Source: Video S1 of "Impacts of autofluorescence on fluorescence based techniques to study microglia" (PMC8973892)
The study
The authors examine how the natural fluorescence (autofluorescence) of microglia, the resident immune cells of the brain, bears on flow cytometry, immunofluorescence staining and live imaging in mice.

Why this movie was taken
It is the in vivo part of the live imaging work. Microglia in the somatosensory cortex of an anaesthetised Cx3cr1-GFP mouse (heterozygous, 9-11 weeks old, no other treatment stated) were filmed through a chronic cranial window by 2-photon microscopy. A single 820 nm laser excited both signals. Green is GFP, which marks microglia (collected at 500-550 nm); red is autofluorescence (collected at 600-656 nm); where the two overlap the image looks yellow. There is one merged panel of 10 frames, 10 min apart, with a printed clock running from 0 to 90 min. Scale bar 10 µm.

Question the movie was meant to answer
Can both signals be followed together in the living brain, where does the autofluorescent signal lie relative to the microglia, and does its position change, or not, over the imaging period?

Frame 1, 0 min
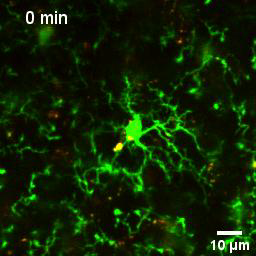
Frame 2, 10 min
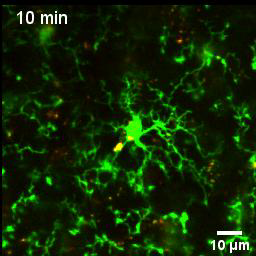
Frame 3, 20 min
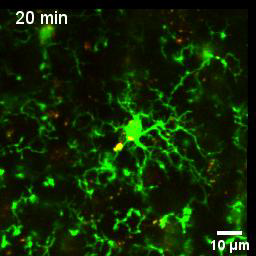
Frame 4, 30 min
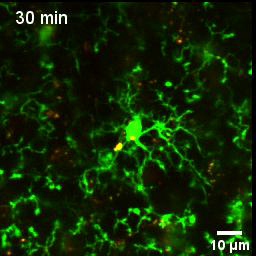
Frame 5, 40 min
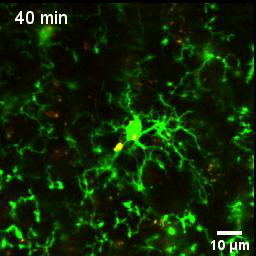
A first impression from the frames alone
A third, small overlapping deposit stays fixed out in the arbour while the hub swells and slims around it. Frames: a small spot with overlapping autofluorescence and GFP sits on the same part of this branch in the close-up at every time point, including when the hub is thick (40, 60 min) and slim (50, 70 min). The notes followed only the soma deposit and the lobed body. Inference: autofluorescent storage may also lie far out in a process and be as fixed as the lobed body, which would leave the soma deposit as the exception. This bears directly on where the signal lies and whether it moves.

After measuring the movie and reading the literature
Faint autofluorescent speck overlaps a microglia branch
In one living mouse microglia, a faint autofluorescent speck about 14 µm from the cell centre is present at the same site on a branch in all 10 frames over 90 minutes, but the movie cannot show whether it is inside the branch or only overlaps it.

Microglia store undigested autofluorescent material in lysosomes. The source paper followed one such granule in a cell body; the first reader pointed to a fainter one out on a branch.

What cannot be tested comes first. There is no z-stack, no unmerged channel and no lysosome stain, so nothing here can place the speck inside the branch. The one indirect test available did not help: when the red peaks around the cell are rotated about it, as many fall on bright GFP as in the real image (above 150: 2 of 22 seen, 1.6 expected, P=0.51).

The speck itself is real. It lies 14 µm from the soma centre, 5.7 µm beyond the hub. Compressed colour paints false red along thin green branches, so I estimated red block by block against equally bright process. The speck exceeds that background in 10 of 10 frames: 41-67 against a mean of 19-22. At most 0.6% of process blocks reach it in nine frames, and 3.8% in frame 8. A noisier statistic gives up to 7.2% in frame 8. Fig 5F, less saturated, shows the same fleck without an arrowhead.

It keeps to one site, but 'fixed' must be loosened. In the smallest tracking window, branch without a speck looks about as still as the speck does. In wider windows the speck is steadier than noise, yet ranges over 1.5-1.65 µm vertically and 0.6-1.1 µm horizontally, partly because a second red patch 2 µm below competes. The lobed body is far better localised, at SD 0.05 µm or less. So the claim 'as fixed as the lobed body' is not supported. The hub's bright area changes from 57 to 148 pixels, and speck red does not follow hub green (r = -0.03).

For the speck being in the branch: it matches an oval GFP patch, and the green is more than autofluorescence alone would give. Against: chance-level overlap; GFP persistence that is ordinary for this cell (19% of process sites are as steady); and red and green maxima that coincided in only 5 of 10 frames. Also, only 26.3% of P90 cortical autofluorescence volume is microglial (PMC10624656). I put it at 50% inside, 45% overlapping or touching from outside, 5% display artefact.

The paper already reports autofluorescent granules in processes close to somata in fixed tissue, and says in vivo only that granules moved little inside somata. What is left is one unremarked live example, in one cell, of a known kind.

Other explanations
(1) A granule of another cell or the neuropil, above, below or against the process: about 45%. For: the overlap is no more than chance; field puncta are numerous and persist equally; only 26.3% of cortical autofluorescence volume at P90 is microglial (PMC10624656). Against: GFP brighter than autofluorescence alone predicts, and an oval green patch matching the red one. (2) Bleed-through, colour subsampling or clipping: about 5%. For: raw red lines along branches are largely this, and frame 8 is weak (0.038 to 0.072 of process sites reach it). Against: excess in 10 of 10 frames, and the separately rendered Fig 5F. (3) Apparent immobility as a by-product of coarse blocks, a small tracking window and registration: real in part. In the smallest window spot-free branch looks about as still as the spot, so movement below about 1-1.6 µm, between 10-min frames, or exchange with the patch below, is not excluded.

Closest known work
Nearest: PMC8973892 (source, opened in passages; figures viewed): same cell, and autofluorescent granules in processes close to somata in fixed tissue; it follows only the soma granule live. What is left as new: one live example at about 10.6 µm from the soma edge, of unproven ownership. PMC10624656 (opened, passages): lipofuscin-like autofluorescence in P90 cortical microglia, 80% of it in CD68+ compartments, most total autofluorescence non-microglial; fixed tissue. PMC7367682 (opened, passages): punctate storage bodies in a subset of microglia, in isolated cells. PMC9674339 (opened, passages): zebrafish microglial lysosomes stay mostly in the soma and phagosomes move from branches to soma; different species, stage and marker. PMC10067636 (opened, passages): autofluorescence at 3 months also in astrocytes, endothelial and oligodendrocyte-lineage cells, which favours the overlap rival.

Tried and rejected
Reading red straight from RGB: luma ridges raise red on all thin branches. First bleed-through null was contaminated by soma and lobed-body pixels (percentiles 0.79-0.96); redone. First tracking compared objects in different window sizes; redone with equal windows and a spot-free control, which weakened the immobility claim. First chance-overlap figure (0.89-0.98) counted the spot and lobed body themselves; replaced by the rotation test. Peak matching at full resolution: the red and green maxima agreed within 0.4 µm in 5 of 10 frames and were 1.8-2.5 µm apart in the other 5 (3, 4, 7, 8, 9), because one of them jumped to a neighbouring structure. Hub size does not predict spot red. The idea that the soma deposit is the sole mover among fixed bodies is not established: the spot itself is too poorly localised.

